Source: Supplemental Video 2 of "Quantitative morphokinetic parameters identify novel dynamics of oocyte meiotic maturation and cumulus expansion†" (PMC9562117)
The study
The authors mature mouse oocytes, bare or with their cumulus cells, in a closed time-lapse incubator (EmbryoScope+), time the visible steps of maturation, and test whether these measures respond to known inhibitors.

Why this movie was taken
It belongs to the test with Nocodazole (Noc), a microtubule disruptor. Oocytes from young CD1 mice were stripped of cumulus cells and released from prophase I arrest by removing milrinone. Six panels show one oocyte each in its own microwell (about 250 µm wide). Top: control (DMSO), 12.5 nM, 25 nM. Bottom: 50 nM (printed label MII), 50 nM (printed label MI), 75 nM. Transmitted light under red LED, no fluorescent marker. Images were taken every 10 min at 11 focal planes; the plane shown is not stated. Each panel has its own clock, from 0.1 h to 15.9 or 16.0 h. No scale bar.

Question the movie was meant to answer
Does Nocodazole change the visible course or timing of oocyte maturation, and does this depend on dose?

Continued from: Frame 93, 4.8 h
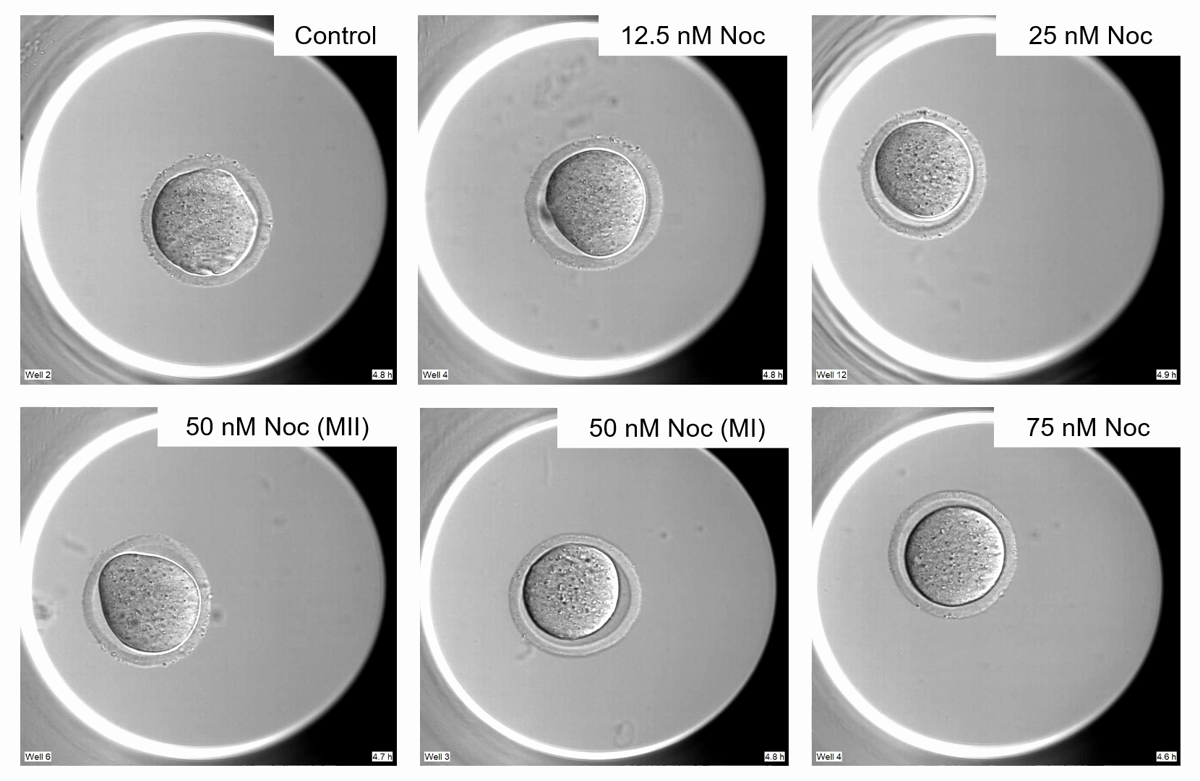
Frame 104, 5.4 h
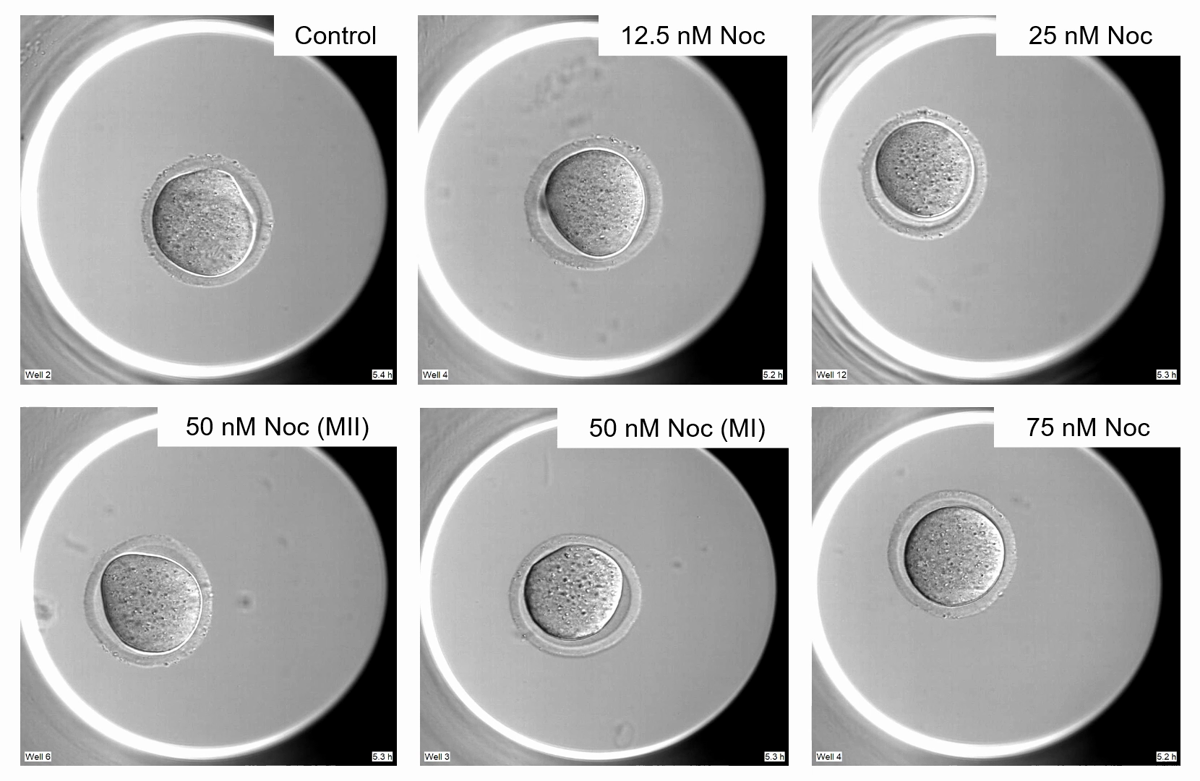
All six oocytes remain in meiosis I, without a polar body by 5.2 to 5.4 h, while cortical deformation moves or spreads. The control's lower margin smooths out as its upper right flank flattens and dips slightly inward, so this cortex is still being remodelled rather than simply moulded against a fixed zona contact. The 50 nM (MI) oocyte, only faintly flattened at 4.8 h, gradually becomes angular. The 50 nM (MII) and 12.5 nM cells keep their shapes; the 25 nM and 75 nM cells stay nearly round.

Late deformation in the MI-labelled oocyte suggests the two 50 nM cells differ partly in timing. If that label records its outcome, it also weakens my guess that softer cells are those that divide. Cortical softening probably follows CDK1 and Mos/MAPK activity, which can proceed while a damaged spindle holds back anaphase. The control's dip is not a cleavage furrow: nothing has been pinched off, and spindle position remains unseen.

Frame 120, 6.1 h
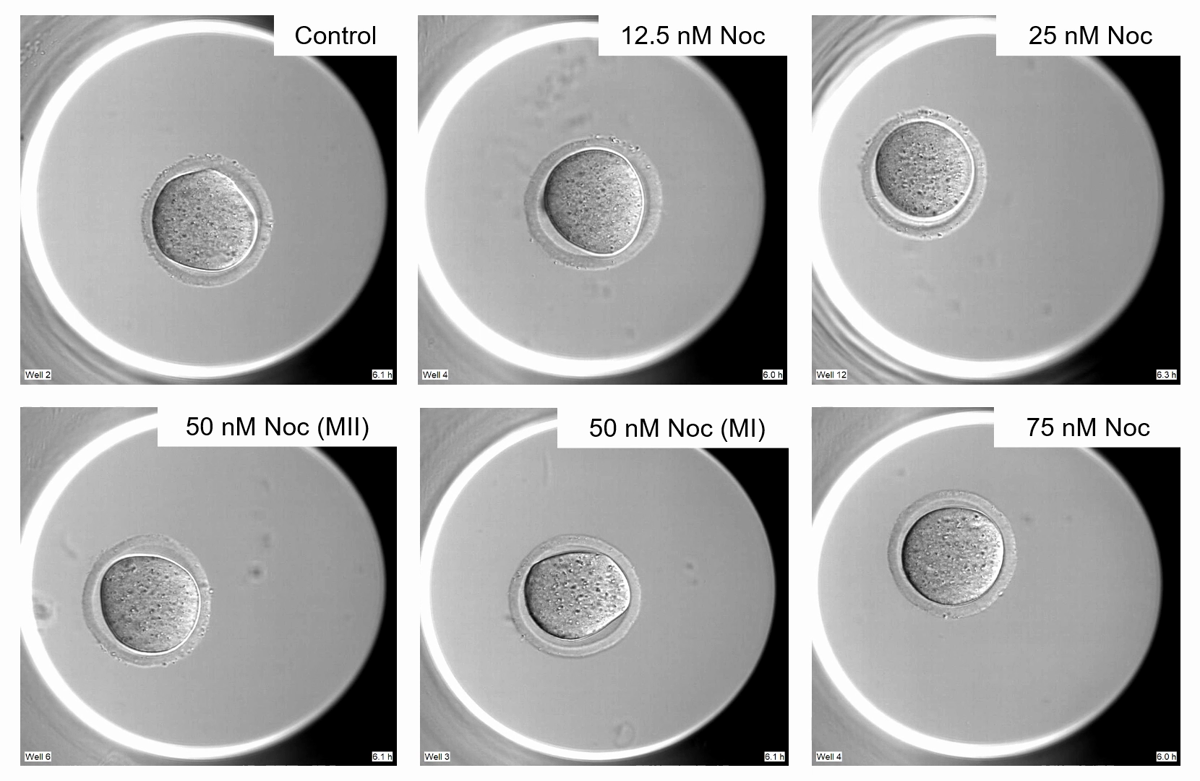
All six oocytes remain in meiosis I, with no polar body by 6.0 to 6.3 h, but their cortices are still being reshaped. The 50 nM (MI) oocyte changes most: by about 5.7 h its lower flank flattens and the cell tapers to a blunt corner that persists. The control's inward dip fills out, leaving a flattened flank and lower margin, while the 50 nM (MII) cell becomes rounder. The 12.5 nM oocyte tapers toward one side, and the 75 nM cell shows only a slight new angularity at its upper margin.

Deformation is therefore reversible and moves around the cell, as expected if low cortical tension lets local actomyosin activity or cytoplasmic flow push the margin about. In other work, depolymerizing microtubules can release GEF-H1 and activate RhoA, raising contractility; that could exaggerate the MI-labelled cell's shape, but the control deforms too. The corner does not reveal chromosome position, and without a control division checkpoint delay remains untested.

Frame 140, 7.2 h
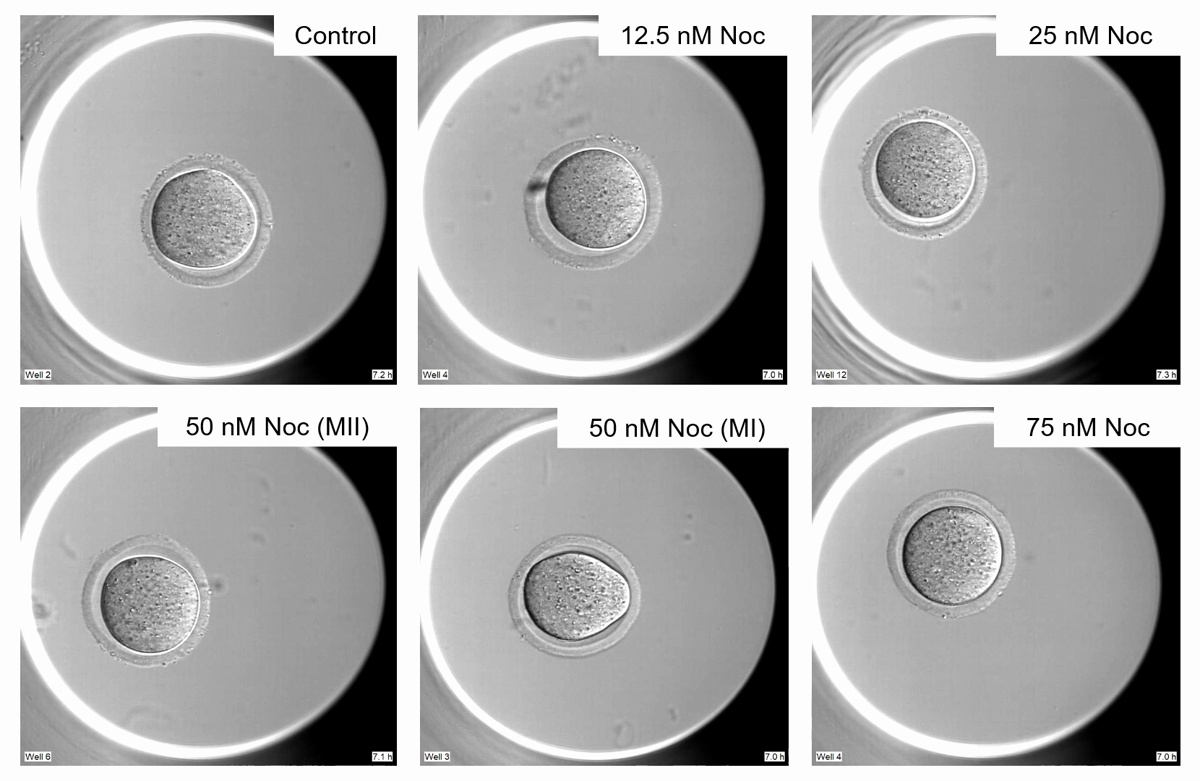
All six oocytes remain in meiosis I, with no polar body by 7.0 to 7.3 h, but most are now rounding up again. The 12.5 nM oocyte, tapered toward one side at 6.0 h, rounds by about 7.0 h; the control loses much of its angularity and the 50 nM (MII) cell is close to round. The 25 nM and 75 nM oocytes stay nearly round. The blurred dark body beside the 12.5 nM cell becomes distinct again as the margin draws back, but it is the debris that came to the zona in the first hour, so it is not a polar body.

The 50 nM (MI) oocyte does the opposite: its taper deepens into a pear shape by about 6.4 h and then persists without pinching. Cells at the same dose therefore differ, and a taper alone does not predict division.

Re-rounding within about an hour shows that the deformation is reversible. Rising cortical tension or a shift in actomyosin activity could restore the sphere; whether this prepares the cell for anaphase is a guess. With the control still undivided, the lack of a polar body at the higher doses remains normal timing rather than evidence of a checkpoint hold.

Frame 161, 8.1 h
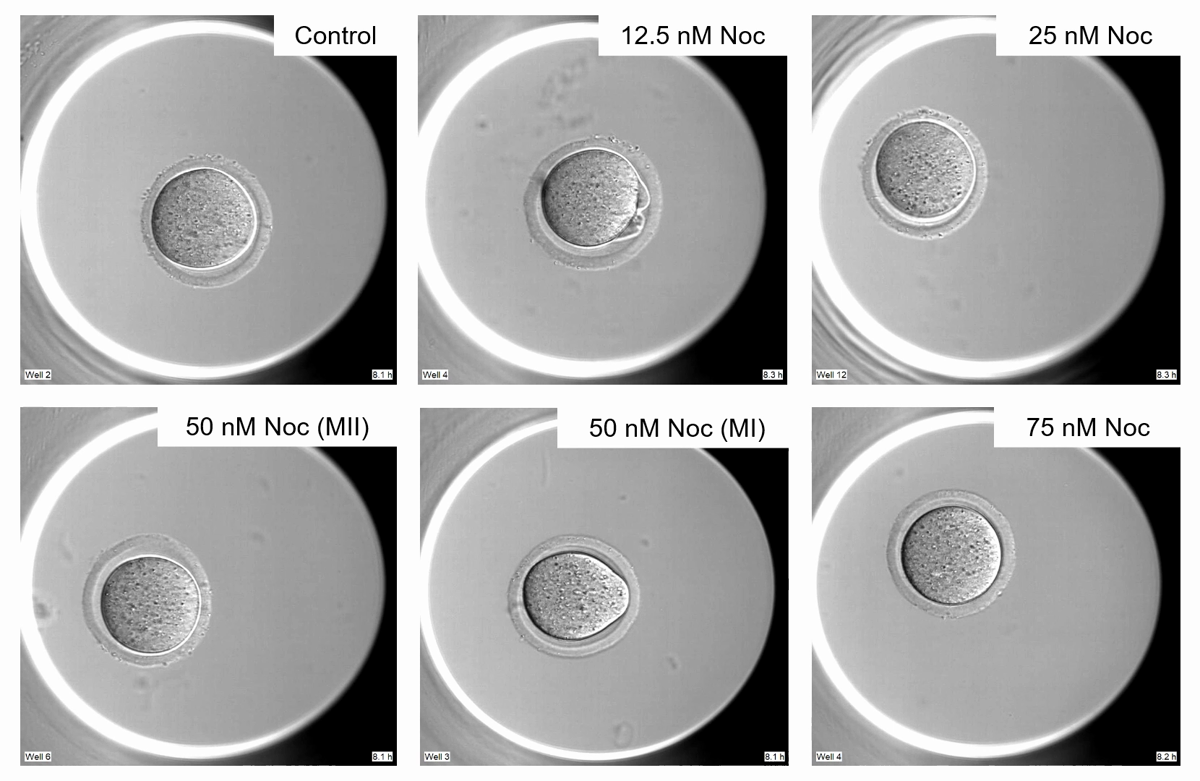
The 12.5 nM oocyte has begun extruding its first polar body. Its cortex is smooth at 7.8 h, bulges into irregular lobes by 8.1 h, and holds clearer, granule-poor lobes at 8.3 h, with a granular patch between or beneath them.

This sudden change, a little over 7 h after nuclear breakdown, fits anaphase I. APC/C has probably overcome the checkpoint, destroying securin and cyclin B1 so that separase splits the homologues. The spindle region and its actin-rich cap, which exclude organelles, are pushing out while a contractile ring begins to narrow the base. In other work, CDK1 inactivation at anaphase triggers actin polymerization that drives the spindle into the cortex and makes it protrude (PMC6168559). Blebbing without division remains possible until one separate body persists.

The control has become rounder but has not divided, so 12.5 nM shows no delay here. The 50 nM (MI) oocyte stays pear-shaped; the other three remain round and undivided.

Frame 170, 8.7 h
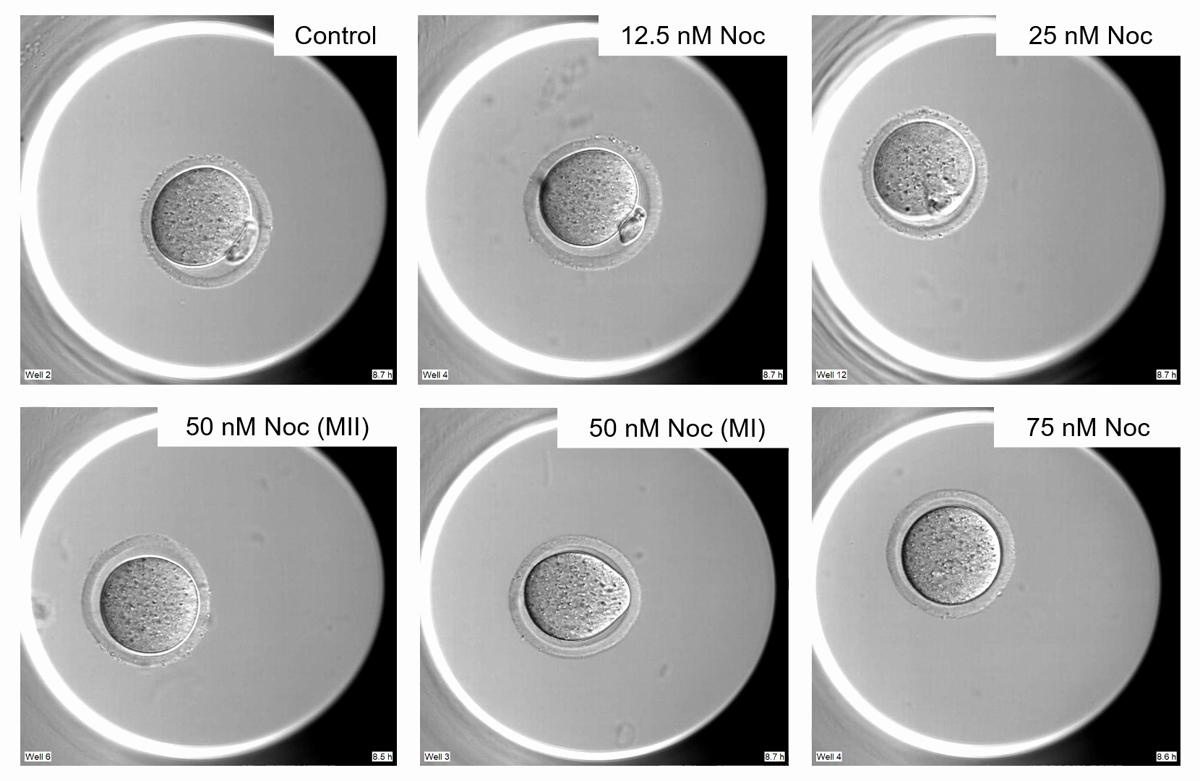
The control and 25 nM oocytes have now joined the 12.5 nM cell in dividing. The control's smooth cortex breaks into irregular lobes by 8.3 h, which gather into a lumpy body at the margin by 8.7 h. The 25 nM oocyte is still smooth at 8.3 h, then develops a rough, partly clear protrusion that still overlaps the cell at 8.7 h, so its separation is unproven. The 12.5 nM cell's lobes have condensed into one compact body with a narrow base, which supports a true polar body over transient blebbing.

In these three, APC/C has probably been released and the contractile ring is closing around the outer half of the anaphase spindle. Onset falls within about half an hour across them, so up to 25 nM the checkpoint seems to be satisfied nearly on time.

The control now gives the needed reference: both 50 nM oocytes and the 75 nM cell remain undivided. That fits checkpoint delay at higher doses, though it is too early to distinguish delay from arrest.

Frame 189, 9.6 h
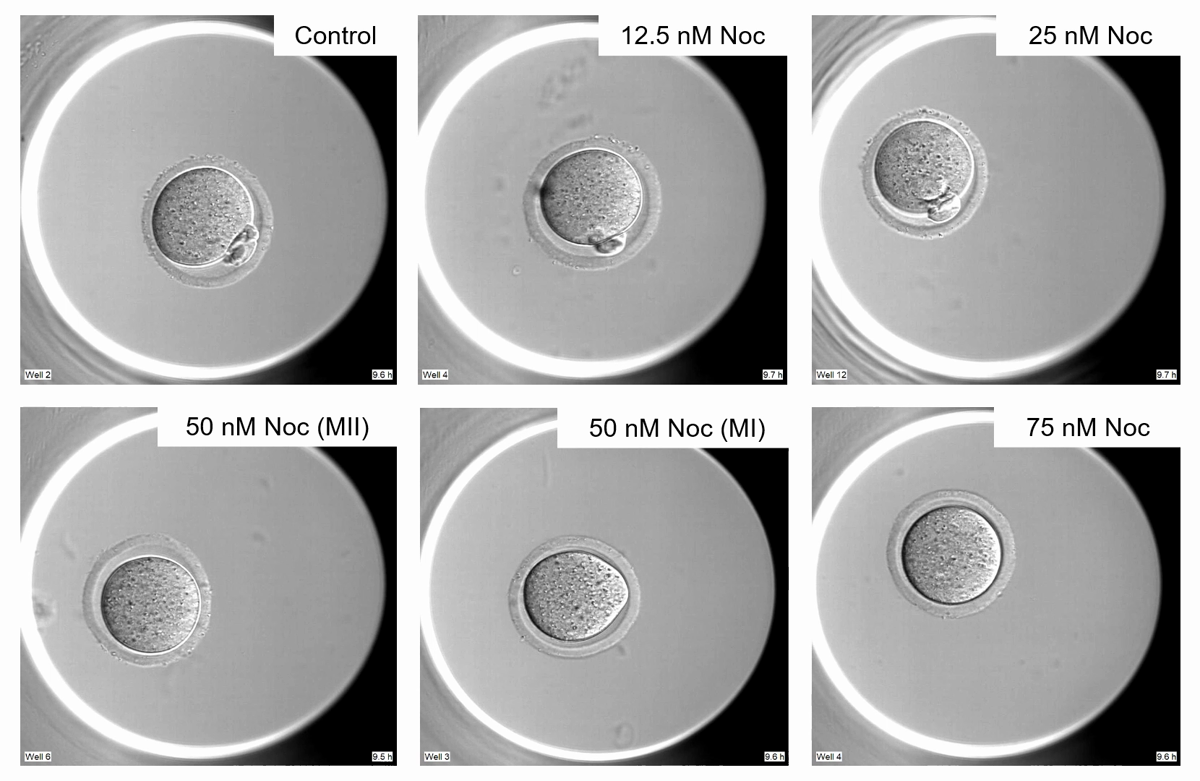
The control, 12.5 nM and 25 nM oocytes are finishing polar body extrusion, while both 50 nM cells and the 75 nM cell remain in meiosis I. The control's lumpy lobes settle into a more compact body wedged between oocyte and zona. The 25 nM protrusion, which still overlapped the cell at 8.7 h, bulges past the margin by about 8.9 to 9.1 h as a smooth body, with a rough second lobe still lying over the oocyte at 9.7 h. This makes true division much more likely.

The contractile ring has probably nearly closed around the midzone microtubules, but the link between the cells cannot be resolved. The 12.5 nM polar body puts out a second granular lobe from 9.3 h and slides along the margin while the dark body outside stays put, so the oocyte may be turning inside its zona, or the polar body moving over it. An untreated oocyte filmed for the same study shows a similar slide, so the drug is not needed to explain it.

More than an hour after the control's onset, the higher-dose cells are unfurrowed and the MI-labelled one still pear-shaped. This strengthens the case for delay, probably by the spindle checkpoint, without proving arrest.

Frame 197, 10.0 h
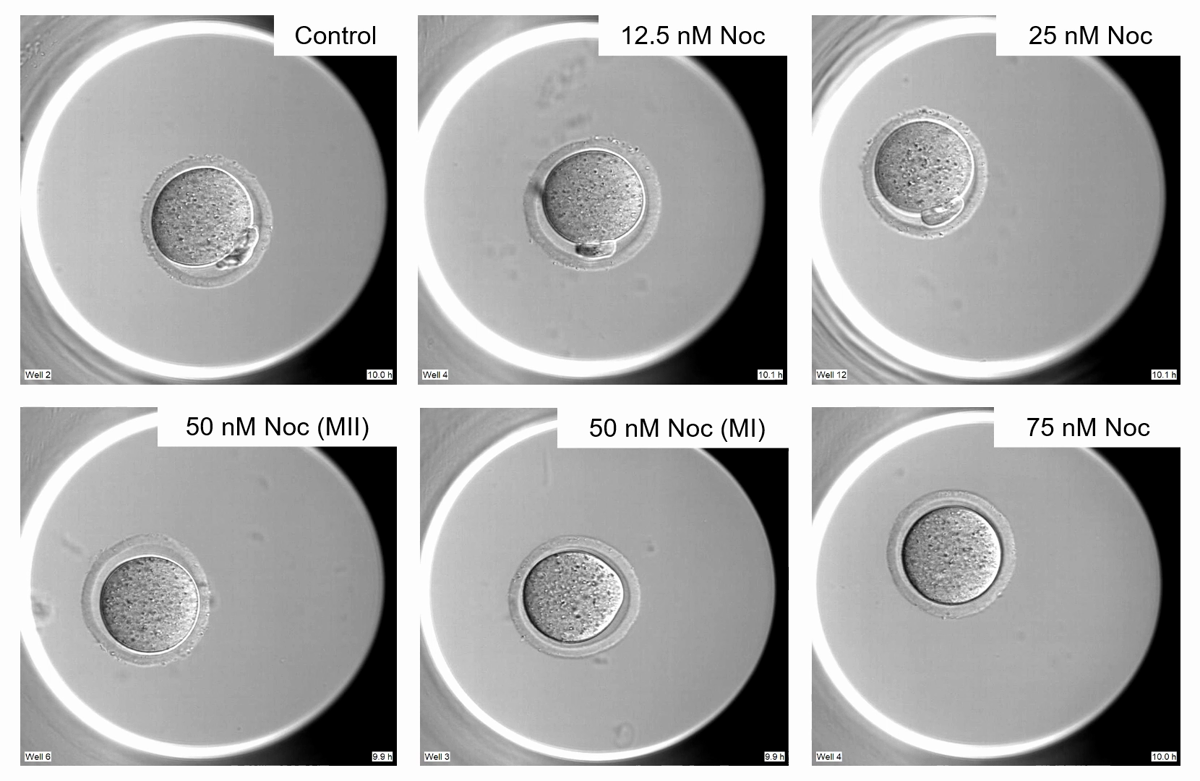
The control, 12.5 nM and 25 nM oocytes are settling from a blebbing division into a stable two-cell form: one large oocyte and one small polar body. The 25 nM cell changes fastest. Its lobes give way between 9.7 and 9.9 h to a smooth oval body at the margin, no longer broadly overlapping the oocyte, which makes extrusion there nearly certain. The 12.5 nM polar body flattens against a now continuous oocyte margin, its contents turning granular, while the control's stays lumpier and spreads along the oocyte.

Blebbing probably subsides as contractility falls and the cortex reattaches to the membrane. In other work, oocytes then restore CDK1 activity and build a metaphase II spindle without reforming a nucleus; none reforms visibly here.

Both 50 nM cells and the 75 nM cell remain undivided, about 1.7 h after the control's onset. The MI-labelled oocyte's pointed end blunts without pinching off, so the taper was reversible cortical deformation rather than slow cytokinesis. Delay and arrest still cannot be separated.

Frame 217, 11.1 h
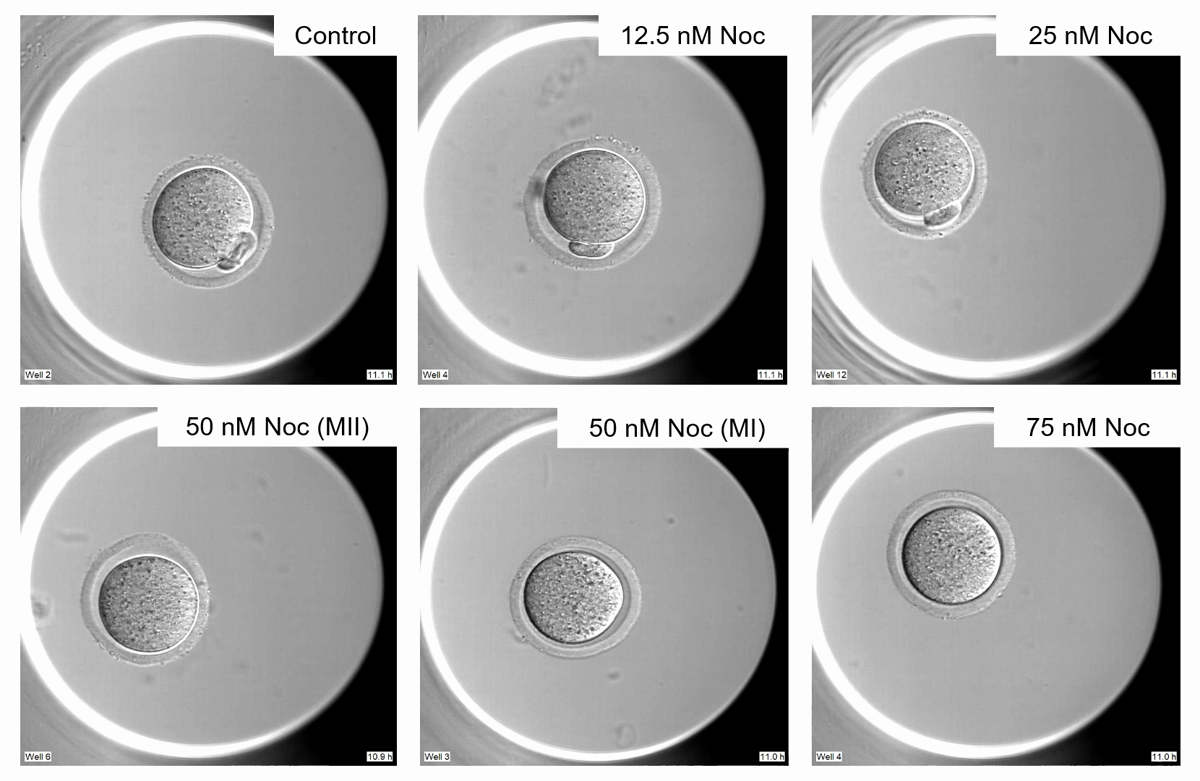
The three divided oocytes are consolidating their polar bodies, while both 50 nM cells and the 75 nM cell still hold in meiosis I. The control's polar body changes most: stretched thin along the oocyte at 10.3 to 10.5 h, it gathers by 11.1 h into a fuller, smoother body that still has more than one lobe. The 12.5 nM polar body loses its dark patch by about 10.5 h and settles into a pale, flattened cap against the oocyte, and the 25 nM one remains a smooth oval. All three persist, as expected if cytokinesis is complete or nearly so and cortical contractility is relaxing; their oocytes are probably building metaphase II spindles, which remain unseen.

The undivided cells show no furrow or protrusion at 10.9 to 11.0 h, about 2.7 h after the control's onset. The MI-labelled oocyte keeps only a slightly tapered end. This lag greatly exceeds the half-hour spread among the dividing cells. It also falls outside the range of 16 untreated bare oocytes filmed for the same study, all of which show a polar body by about 9.5 h. Both favour a checkpoint-dependent hold, although with one or two cells per dose natural variation remains possible.

